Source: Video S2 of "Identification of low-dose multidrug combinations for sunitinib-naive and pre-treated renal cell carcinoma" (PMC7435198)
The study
The authors search for low-dose four-drug mixtures against human renal cell carcinoma lines, either never exposed to sunitinib or chronically treated with it (-ST), and test them in flat cultures and in 3D co-cultures of several cell types.

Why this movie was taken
It documents the 3D co-culture model during its first hours; no drug-mixture treatment is mentioned for it. A498-ST carcinoma cells (70%, green CellTracker), NHDFα human dermal fibroblasts (20%, blue) and ECRF24 human immortalised endothelial cells (10%, red) were stained separately, mixed with 2.5% Matrigel, seeded in a round-bottom, cell-repellent well and briefly centrifuged. The dyes mark cell type only. Single fluorescence panel; the companion Video S1 is bright field. The printed clock runs from 0:00:00 to 15:30:00 (about 30 min per frame if evenly spaced), although the supplement says recording lasted 24 h. Scale bar 1000 µm.

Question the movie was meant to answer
How do the overall shape and size of the co-culture, and the positions of the three cell populations, behave over the first hours after seeding?

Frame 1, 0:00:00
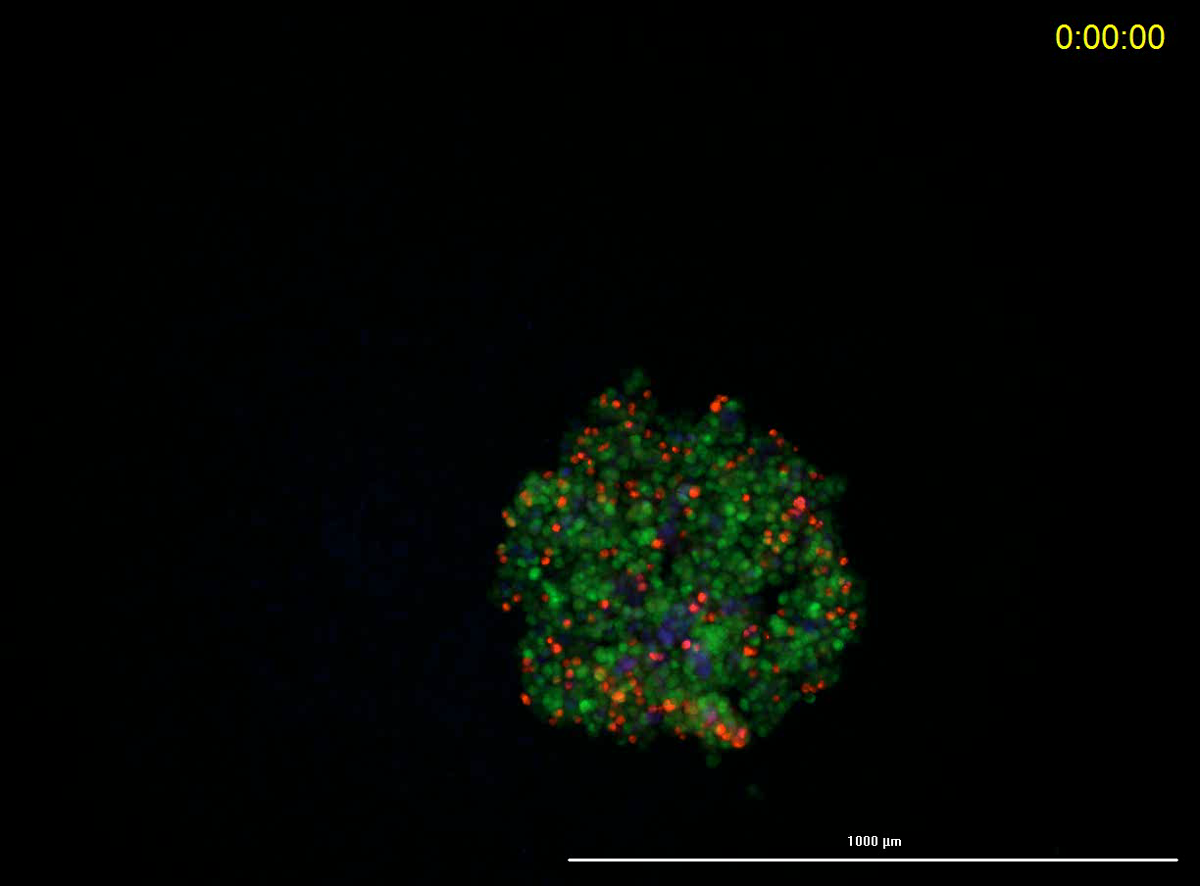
Three human cell types are starting to build a small tumour-like tissue. The A498-ST carcinoma cells, adapted to chronic sunitinib, are the bulk; NHDFα fibroblasts can pull on neighbours and matrix through actomyosin and integrins; ECRF24 cells supply the endothelial component. Because the well repels cells, they can hold only to one another and to the dilute Matrigel, whose laminin and collagen IV offer integrin ligands. In other spheroid systems loose aggregation comes before compaction; in three epithelial lines E-cadherin, actin and microtubules drove both phases, with a cell-type-dependent part for integrin signalling through FAK (PMC6361217). Differences in adhesion and contractility can also sort cell types. The movie tests whether this mixture compacts and whether its populations rearrange; the dyes report identity only, not viability or signalling.

At clock zero the cells form a loose sheet or shallow mound about 600 µm across, probably gathered by the centrifugation and the curved well rather than by their own adhesion. Most carcinoma cells are still round and individually distinct, with gaps between them and a ragged, lobed margin, so cohesion looks weak. Endothelial cells are scattered singly and in small clusters throughout, including at the rim. Fibroblasts appear as dim patches, more evident in the central and lower interior, though weak dye signal makes their distribution uncertain. No clear sorting is established yet.

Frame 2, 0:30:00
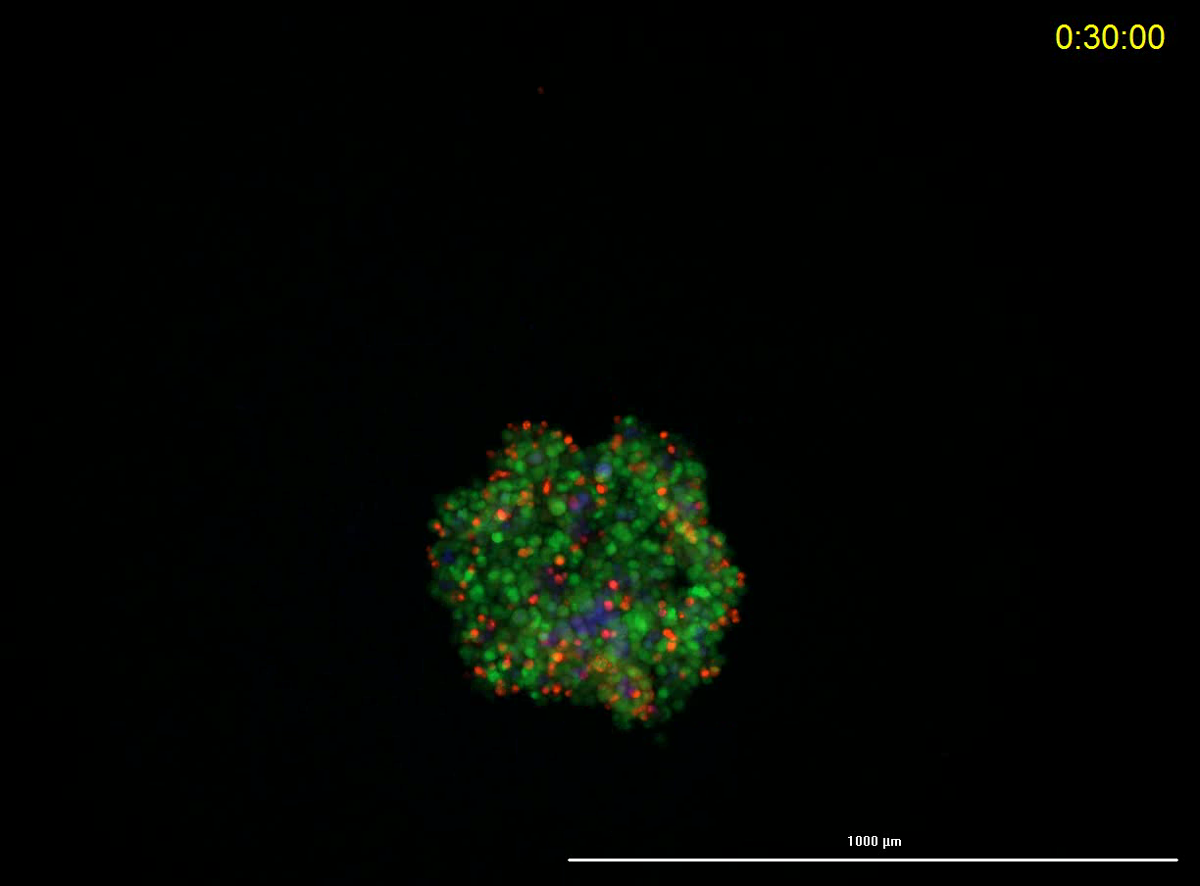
The co-culture is already contracting: within half an hour its diameter falls from roughly 600-650 to about 520-530 µm, so its projected area drops by a little over a quarter. Carcinoma cells pack closer and the gaps narrow, but most still look round, so the shrinkage comes from cells drawing together and probably piling up rather than from individual cells flattening or shrinking. The overlapping, blurred signals along parts of the rim fit such thickening.

This is fast enough to use adhesion receptors and actomyosin the cells already carry, with integrin-Matrigel links and early cadherin contacts probably transmitting the pull. Settling down the curved well could contribute too, and the dyes cannot separate the two.

Neighbourhoods survive the contraction: the central-lower fibroblast patch, the upper cleft and the gap near one flank remain recognisable, while endothelial cells stay dispersed through the interior and rim. The mass is therefore contracting largely as one body, without visible sorting. Its centre also shifts by about 140 µm. A scratch on the well in the companion bright-field movie moves only about 20 µm over the same step, so most of this is the aggregate itself sliding over a surface it cannot grip.

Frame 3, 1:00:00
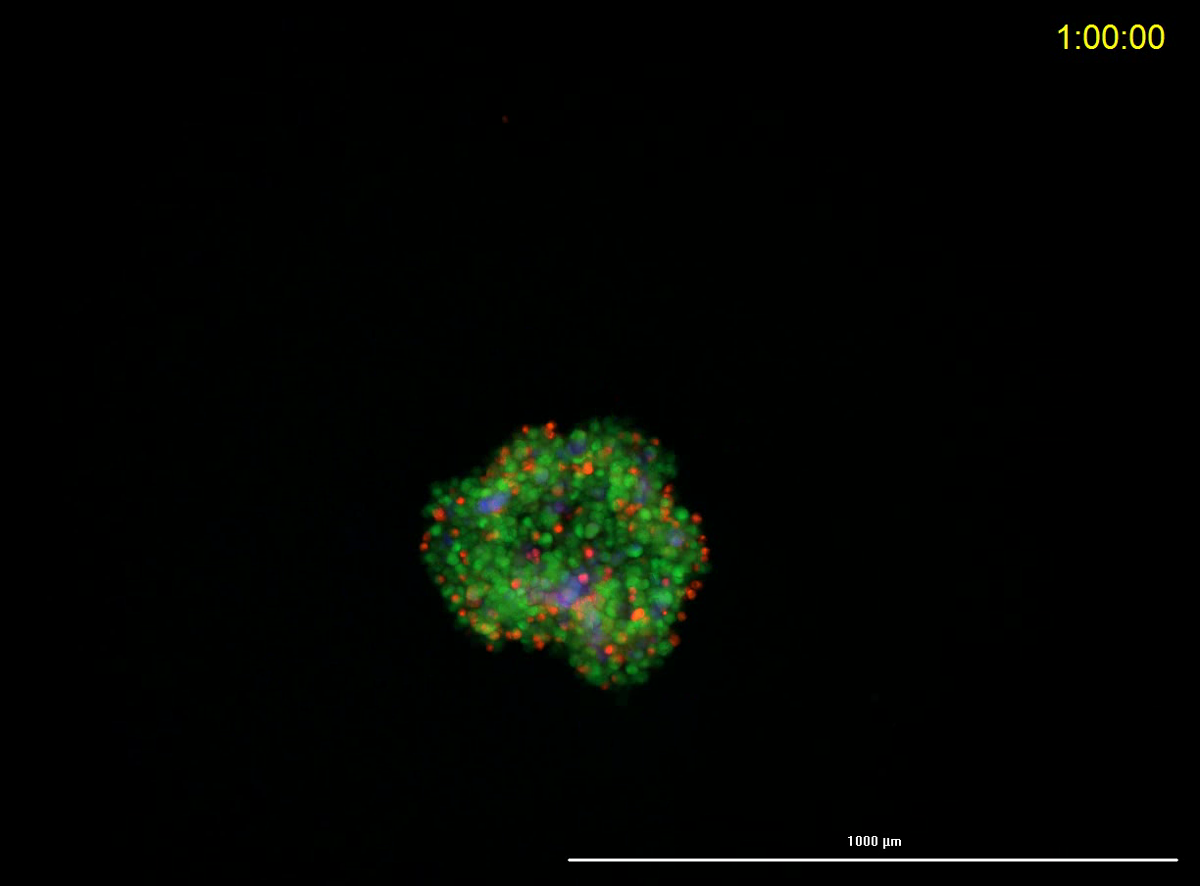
The co-culture keeps contracting only slightly more slowly: it now spans about 445-480 µm, and its projected area falls by a little under a quarter, against a little over a quarter in the first half hour. The margin is also being remodelled. The cleft between the upper lobes has largely filled and the flank gap has closed, as expected if new cell contacts zip facing edges together under tension. A notch persists at the lower margin, so rounding is incomplete.

Carcinoma cells overlap in a hazy band around the periphery, while central cells remain darker and more distinct. The companion bright-field movie shows the same pattern in transmitted light, with a dark rim around a paler centre, so the rim really is thicker than the middle. The outer sheet is probably heaping up or curling inward to make it.

The central-lower fibroblast patch and its adjacent endothelial cells stay together, so neighbourhoods again survive. A second fibroblast patch stands out near the upper flank, through either clustering or a focus change. Endothelial cells remain dispersed, including at the rim, without clear sorting.

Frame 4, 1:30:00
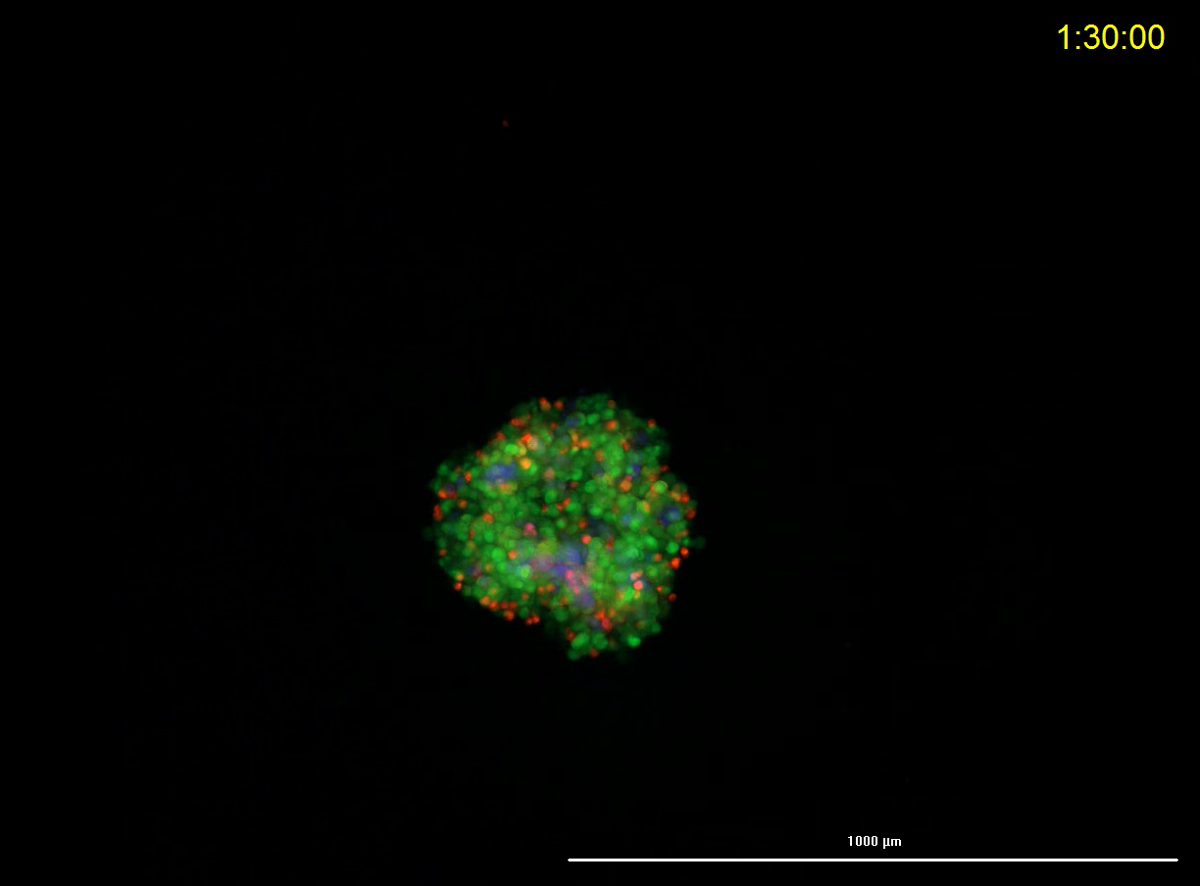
The co-culture is still contracting, but each step is smaller: it now spans about 430-440 µm, and its projected area falls by roughly a tenth. The easiest gaps have probably closed, so further shrinkage must come from cells climbing over one another or enlarging their contacts against a denser, stiffer mass.

Carcinoma cells now overlap across more of the formerly darker centre, so thickening seems to be spreading inward from the rim, although a focus change could contribute. Most still look round, and the lower notch persists, so surface tension has not yet smoothed the margin.

The central-lower fibroblast patch stays beside its endothelial neighbours, and the upper-flank patch persists but looks more diffuse, perhaps because cells now overlie it. Endothelial cells remain dispersed inside and along the rim, still without clear sorting. The whole mass shifts about 40 µm while a distant speck barely moves, suggesting that it slides freely on the cell-repellent surface.

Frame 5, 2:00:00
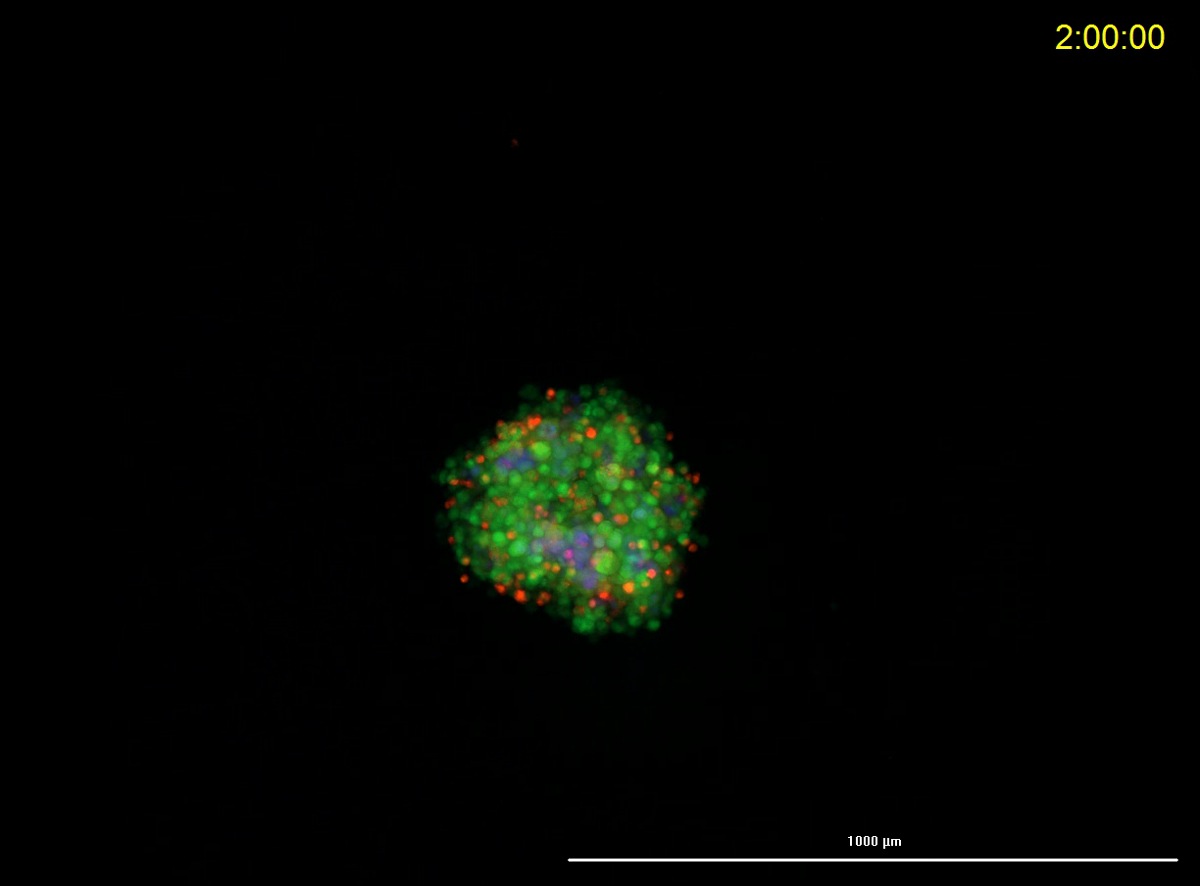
The co-culture is now nearing the end of its fast in-plane contraction and is rounding up. Its width holds at about 430 µm, while its long lower lobe is drawn in, shortening the other axis from about 435 to 405-415 µm. The lower notch becomes shallower, as expected if contractile tension and growing cell contacts pull a protruding lobe toward the main mass, although tilting could also foreshorten it.

Carcinoma cells now overlap across most of the formerly darker centre. A few appear as large, soft-edged discs, probably cells lying outside the focal plane rather than swollen ones, which supports growth in thickness. Individual cells still bulge from the margin, so compaction is incomplete.

Both main fibroblast patches keep their places, and endothelial cells remain dispersed inside and along the rim, without clear sorting. The mass shifts by about 25 µm and a distant speck by about 35 µm in a different direction, while the well itself stays still in the companion bright-field movie. Both therefore move freely on the repellent surface, each along its own path.

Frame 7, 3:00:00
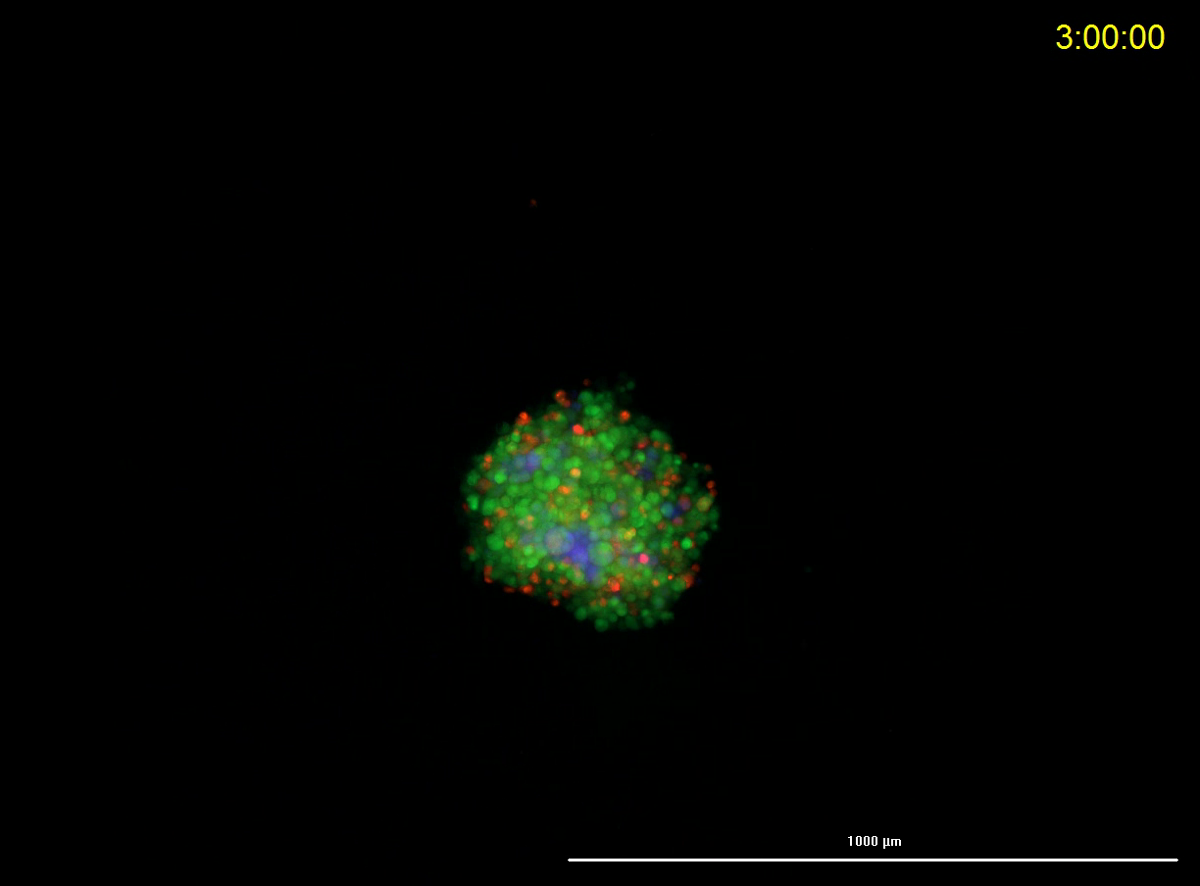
The co-culture has moved from fast gathering into slow consolidation: over a full hour its axes shrink only from about 430 × 415 to 420 × 400 µm, close to measurement error. Remaining work is probably contact enlargement and cortical tension inside an already crowded mass, though most carcinoma cells still look round, the lower notch persists and a few loosely attached cells project from the upper margin.

The central-lower fibroblast patch now looks more continuous and less mixed with endothelial signal. Fibroblasts may be drawing together through contractility or mutual adhesion, but a focus shift or overlying cells could look the same. The upper-flank patch and smaller patches on the opposite flank persist, and endothelial cells remain dispersed, so large-scale sorting is not evident.

Two distant specks on different sides each move roughly 85-100 µm closer to the mass. This suggests that the curved well still funnels loose material inward, so passive sliding probably helped the early gathering alongside active contraction.

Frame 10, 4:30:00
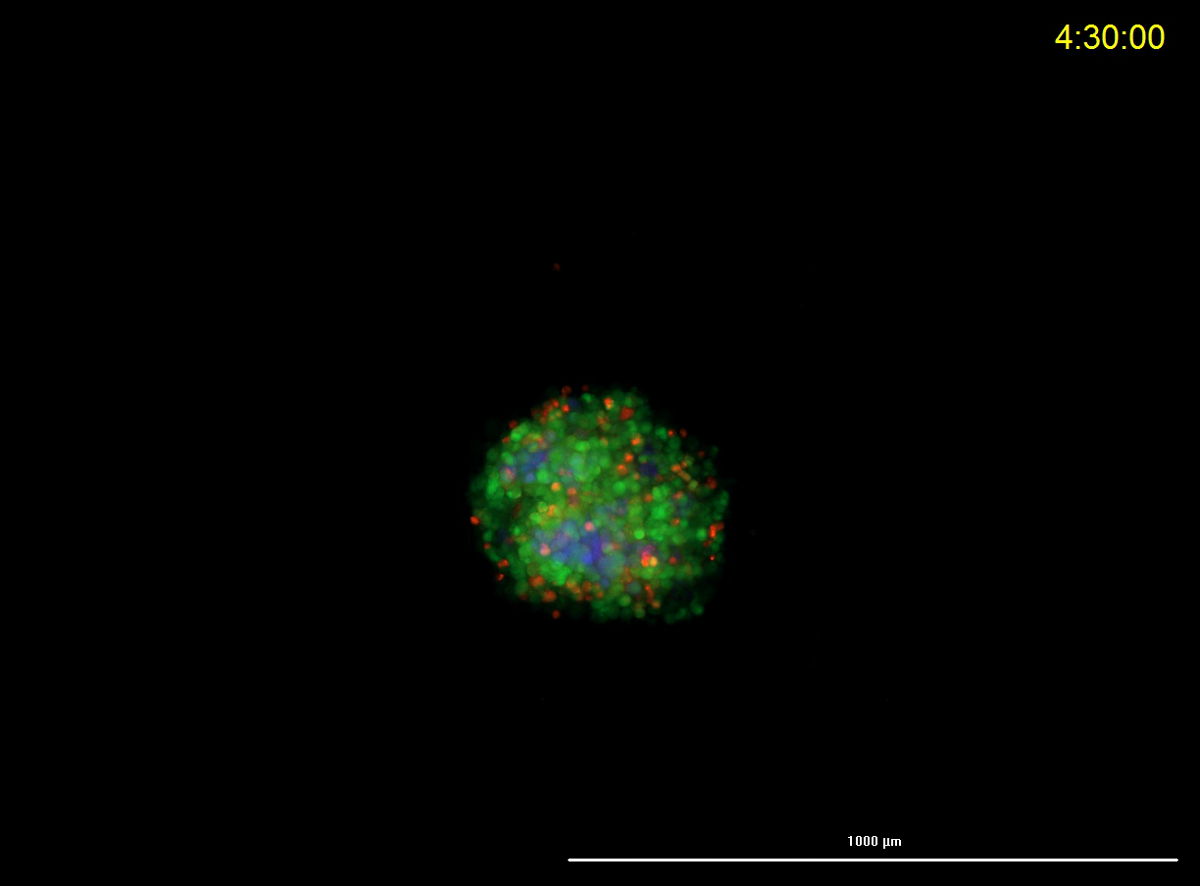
The co-culture has stopped shrinking in plan view for now, and most of the change is smoothing of its outline. Its projected area is unchanged over ninety minutes: the width stays near 420-430 µm, and the other axis shortens from roughly 400 to 380 µm only as the lower lobe draws in and the notch largely fills. The loose cells projecting from the upper margin no longer stand out by 4:00. Growing contacts and tissue tension probably pull these protrusions in, although tilting could contribute. A shallow upper indentation and bumpy, still-round carcinoma cells show that rounding is incomplete.

Carcinoma signal stays stronger inside than along the rim, the reverse of the first hour's pattern and fitting a mass that is thickest centrally.

Fibroblast patches are joining up. Several separate spots near the central-lower patch merge with it, so about eight distinct patches become four while the main one broadens. This supports the idea that fibroblasts draw together, through mutual adhesion, contractility or both, although focus could add to the broadening. The upper-flank patch persists and also widens. Endothelial cells remain dispersed inside and at the rim, without clear sorting.

Two distant specks each approach by another 110 µm or so, further supporting passive funnelling.

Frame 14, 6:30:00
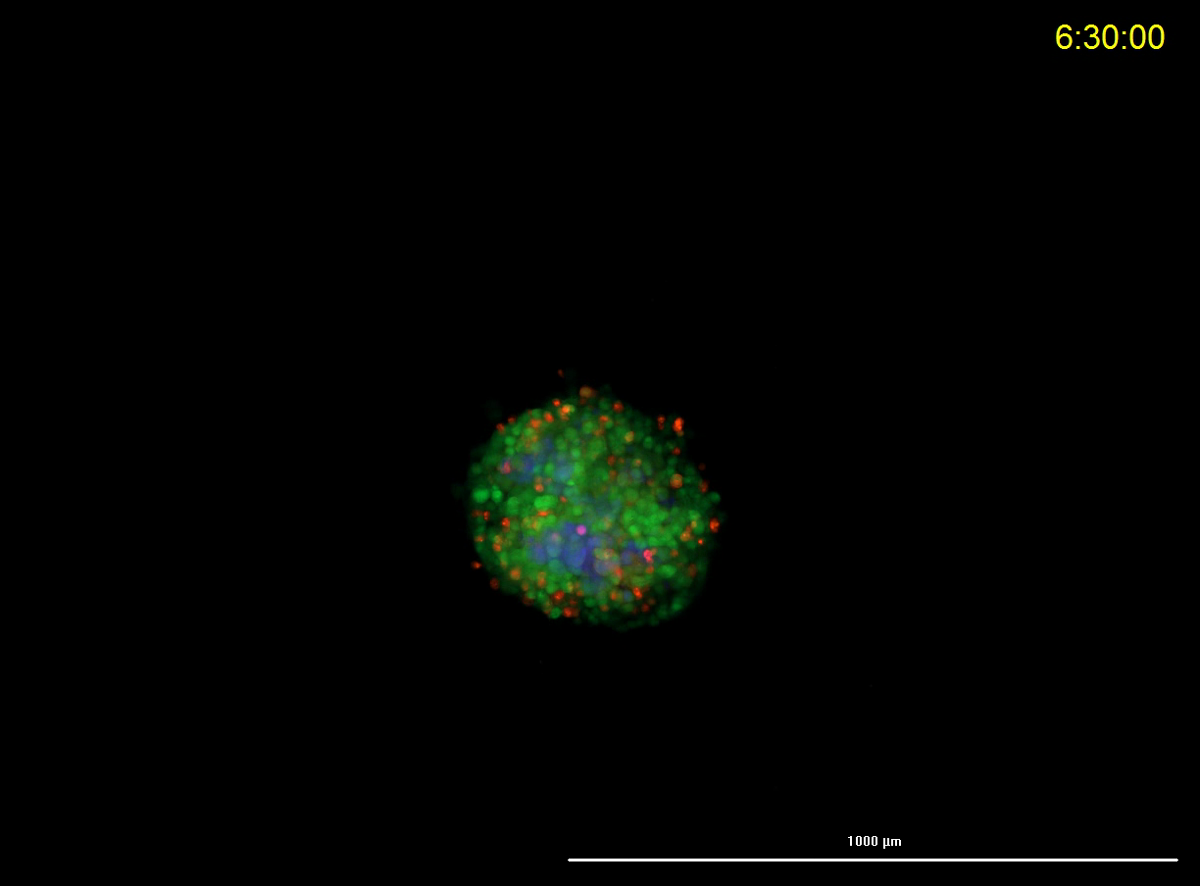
The co-culture holds its size in plan view and is refining its shape. Its axes stay near 410-425 × 380-390 µm, an unchanged area within measurement error, but the lower notch is gone and the lower margin forms a smoother arc. In the companion bright-field movie, bumpy single cells along much of the margin give way to a continuous dark contour, so outer cells are probably flattening and sealing to one another under tissue tension. Many carcinoma cells remain round and the upper-flank indentation persists, so compaction is incomplete.

The two main fibroblast patches stay in place, arguing against wholesale mixing, and a thin chain of fibroblast signal now reaches from one toward the other. Fibroblasts may be linking the two patches inside the carcinoma mass, or deeper cells may be coming into view. Endothelial cells now stand out more along the rim than inside, a possible early peripheral bias, though deeper cells may simply be blurred or hidden by overlying carcinoma cells. A small endothelial group also protrudes at the indented flank, so the surface is not sealed there.

A speck carrying the endothelial dye, probably a stray cell or fragment, travels about 170 µm to just outside the upper margin. Its steady approach fits funnelling by the well; attachment is not shown.

